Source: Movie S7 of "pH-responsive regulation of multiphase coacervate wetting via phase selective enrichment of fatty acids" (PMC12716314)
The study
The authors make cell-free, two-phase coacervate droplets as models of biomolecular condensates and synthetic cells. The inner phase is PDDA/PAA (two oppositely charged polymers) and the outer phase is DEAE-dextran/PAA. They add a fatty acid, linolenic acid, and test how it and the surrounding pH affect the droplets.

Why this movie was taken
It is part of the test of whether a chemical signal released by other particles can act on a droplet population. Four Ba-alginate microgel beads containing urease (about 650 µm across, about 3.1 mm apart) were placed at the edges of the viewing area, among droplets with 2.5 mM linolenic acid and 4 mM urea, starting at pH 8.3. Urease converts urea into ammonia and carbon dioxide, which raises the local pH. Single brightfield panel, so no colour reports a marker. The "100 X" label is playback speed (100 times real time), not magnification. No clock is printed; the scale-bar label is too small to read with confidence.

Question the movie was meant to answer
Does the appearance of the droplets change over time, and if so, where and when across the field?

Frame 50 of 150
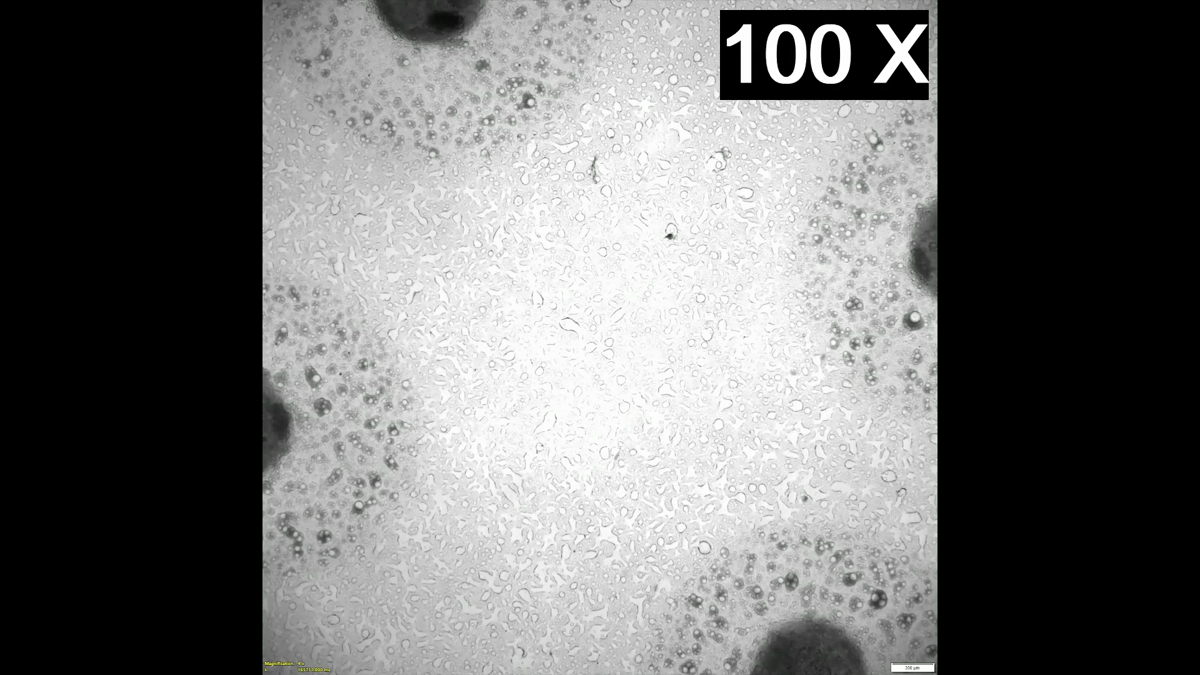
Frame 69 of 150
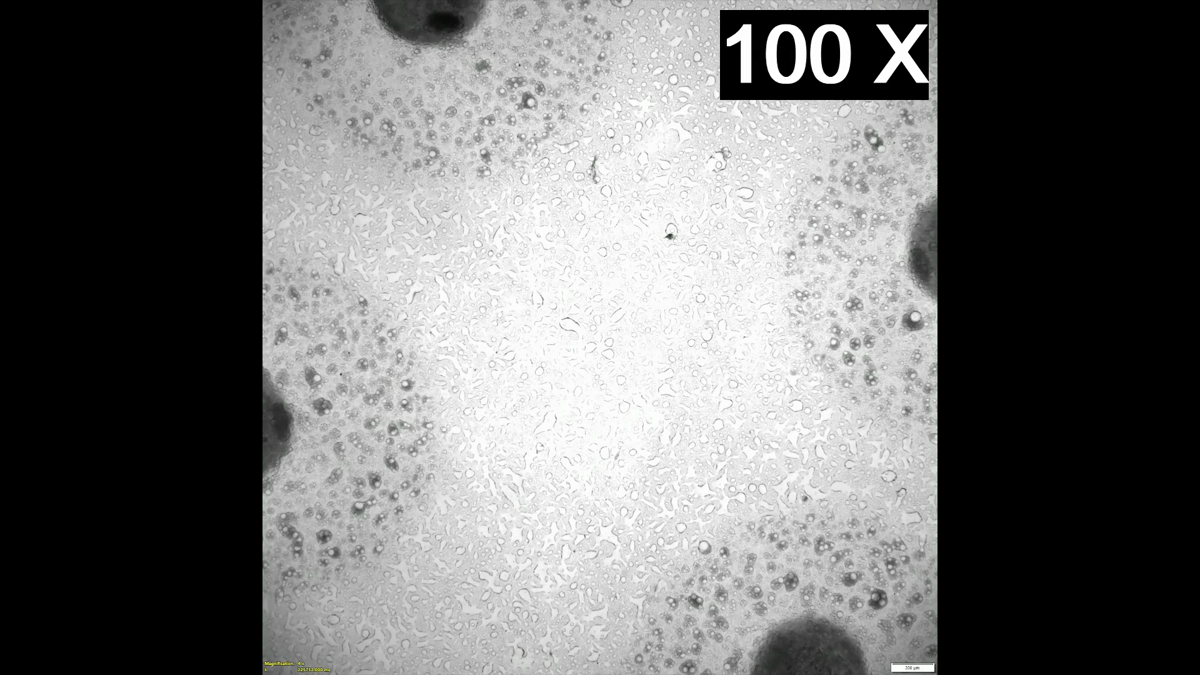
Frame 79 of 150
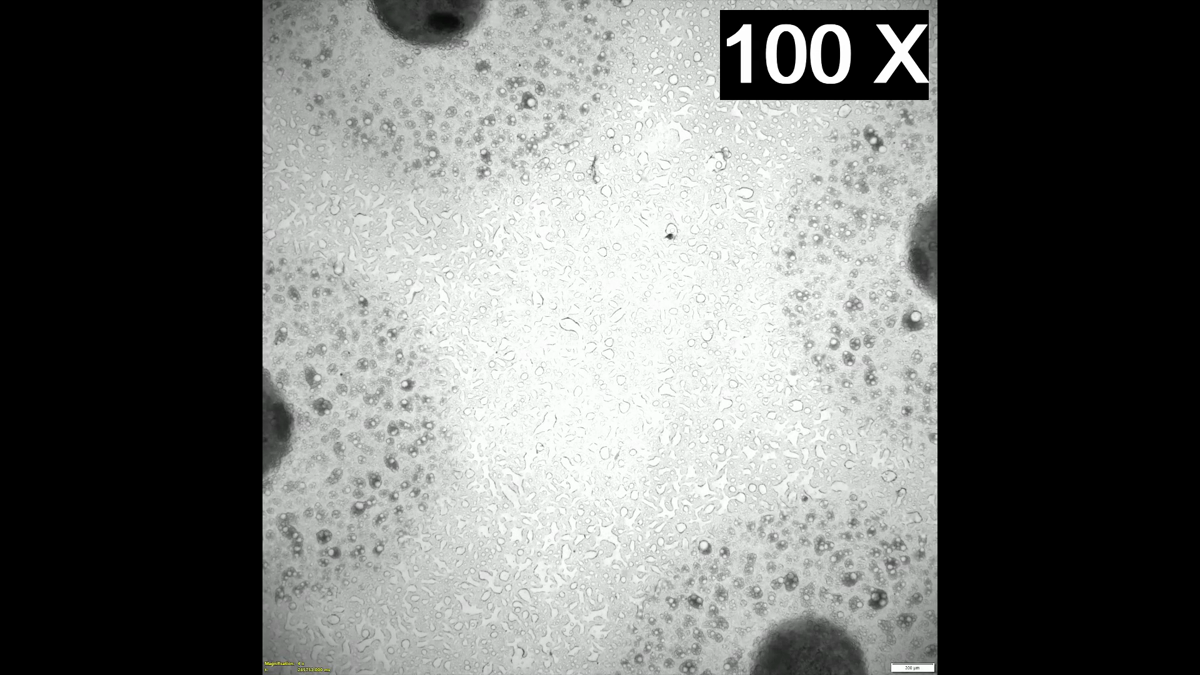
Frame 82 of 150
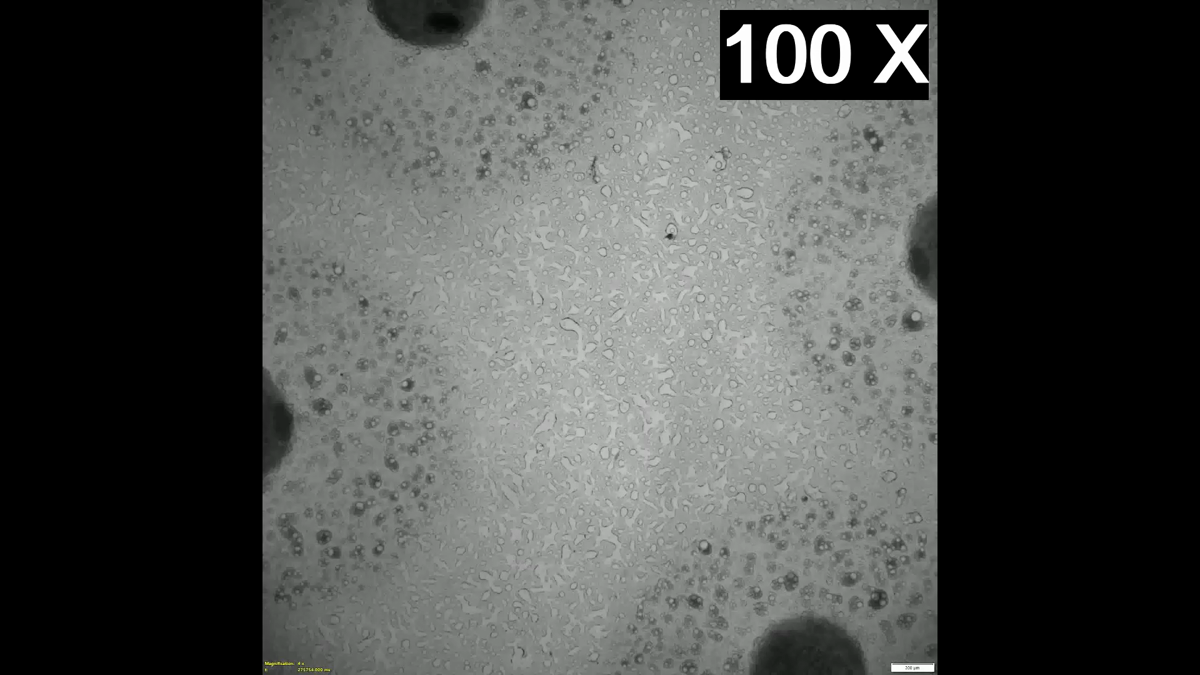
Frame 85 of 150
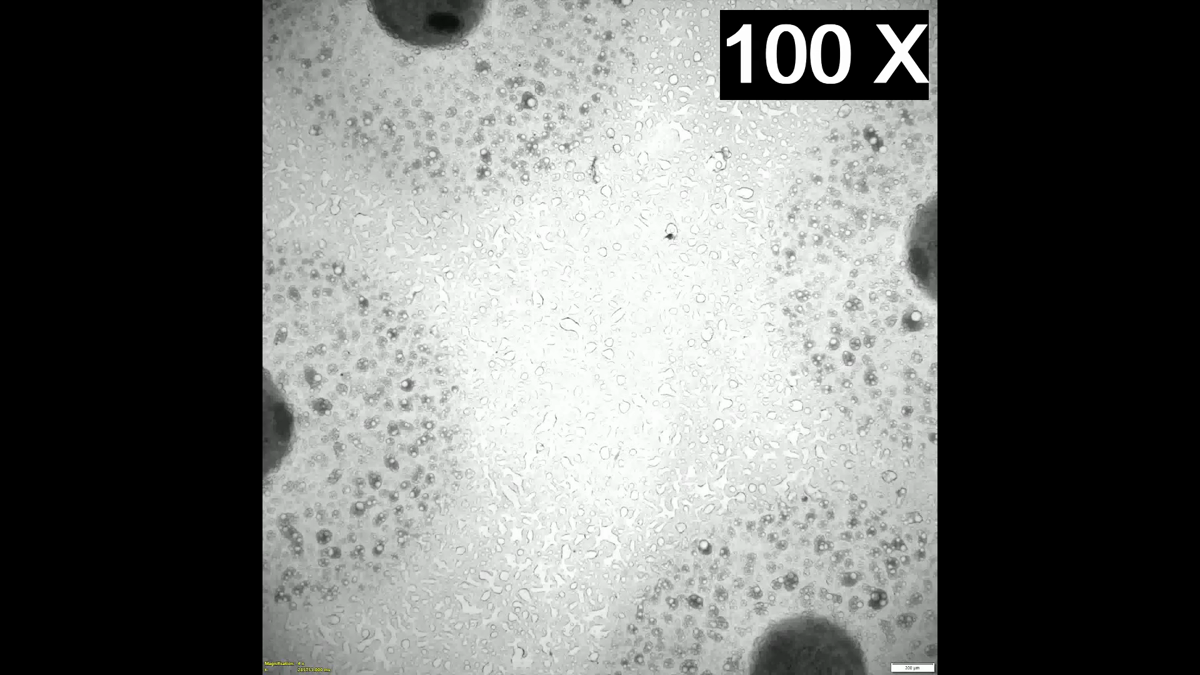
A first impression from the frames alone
A second, slower change follows vacuolisation: a dark band moves outward and leaves paler, foamy droplets behind it. Frames: droplets are darkest soon after conversion. The same stationary droplets near the left-hand bead then turn grey and grainy, so the darkest population forms a band that moves outward with the front. Inference: the response has at least two stages. First, small vacuoles scatter light. Later, at higher dose or longer exposure, the vacuoles coarsen or vent, or the DEAE-dextran phase loses polymer or fatty acid. Position behind the front would then record exposure history. The background does not describe a second stage.

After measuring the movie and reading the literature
Droplets darken at the front, then slowly clear
In this one movie, 216 of 224 tracked droplets that darkened early as alkali spread from enzyme beads had become clearly paler by the end, so the darkest droplets formed a broad band that moved outward behind the front; why they clear is untested.

The cause of this change is untested: no labelled outer phase, high-magnification view or fixed-pH step of this experiment was available. The change itself is clear. When the alkaline front reaches a droplet, it darkens, peaks about 20 frames (roughly 1.1 min) after half-rise, and then slowly clears. Of 224 droplets converted before frame 60 around four beads, 216 ended more than 10% below their own peak. Among 495 converters, median darkness is 0.80 of peak at +60 frames and 0.62 at +120; cohorts peak in order, at frames 33, 51, 78 and 105. The darkest population therefore moves outward, as a broad band.

Could it be an artefact? Drift is at most 0.1 pixel and central debris keeps its contrast, though a speck near the left bead varies without trend. The display does change, and a contrast step at frame 82 inflates the whole-movie loss. The cleanest test compares frames 82 and 110 at matched display: droplets converted before frame 60 fall to about 0.915, while those just converted stay at 0.994. Against a uniform effect, 24% of the oldest droplets did not fall in that interval.

The grainy look is weaker evidence. Fine grain relative to darkness first falls and only partly recovers. In patches, the finest band gains share while total contrast power more than halves. Coarsening is not shown in this movie. By eye, late remnants carry bright round bodies at their rims. By eye in Movie S6, with oleic acid and a buffer jump, fine vacuoles give way to larger ones as inner droplets separate, but automatic sizing did not confirm growth. I infer that vacuole merging or emptying, loss of outer-phase material and dewetting together reduce scattering. pH dose and elapsed time cannot be told apart.

The source paper reports vacuolisation followed by dewetting over about 20 min, and dissolution of the outer phase at higher fatty-acid dose. Fig. 4f shows a fluorescence dip and recovery that fits passing opacity; Fig. S23 outlines only the front; Fig. S25 maps dewetting. I found no description or plot of the clearing. Vacuoles that fuse, grow and empty are known in other droplets.

The observation holds for this movie. The claim that a second stage is undescribed does not: the paper has one. What remains new is the time course of droplet darkness, a modest detail of a known process.

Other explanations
1. Display, focus or compression as the whole cause, under 5%. For: contrast step at frame 82, clipping at centre, speck variation. Against: at matched display older droplets fade and new ones do not. It does explain part of the size of the loss.
2. Peak selection (any trace falls after its maximum), under 5%. Against: raw cohort medians fall from about 0.20 to 0.12, and the matched-display comparison is not chosen by peak.
3. Loss of outer-phase material alone, about 15%. For: dissolution at higher dose; texture power falls with no measured coarsening. Against: red outer-phase bodies remain at 108 min in Fig. 4b.
4. Dewetting and reshaping alone, about 10%. For: the dewetting front follows the vacuolisation front. Against: texture is also seen inside remnants (by eye).
5. pH dose versus time since conversion: untested and not separable here. Later cohorts rise more slowly (50-90% in 8, 9, 12, 15 frames), but peak-to-85% is 21, 24, 27 and 25 frames (last cohort cut off, 55% reached).

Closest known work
Nearest: PMC12716314 (source, opened): vacuolisation, then dewetting, and dissolution with dose. Left as new: the time course of droplet darkness and the moving dark band.
PMC4756681 (opened): vacuoles in polylysine/oligonucleotide coacervates fuse, grow and are expelled, with polylysine loss. Differs: electric field, repeated cycles, no front.
PMC10275875 (opened): vacuoles in DNA droplets grow and pop while enzymes degrade the droplets. Differs: no pH front, no opacity time course in the passages read.
PMC10347549 (opened): urease/glucose-oxidase pH control of coacervate vesicles; vacuoles expand and coalesce on acidification. Differs: opposite pH direction, no spatial front.
PMC9814597 (not opened, abstract): basic front from urease particles in a gelling mixture; no coacervates.

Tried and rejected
Vacuole coarsening in S7 from spectral bands: not shown, power shifts relatively to fine scales. Steady increase in grain: not shown, grain relative to darkness first falls. Automatic blob sizing in S6: no consistent growth, stuck near the smallest scale; coarsening there rests on viewing. A sharp dark band: not supported, outer bins are flat. Timing dewetting in S8 droplet by droplet: not attempted.

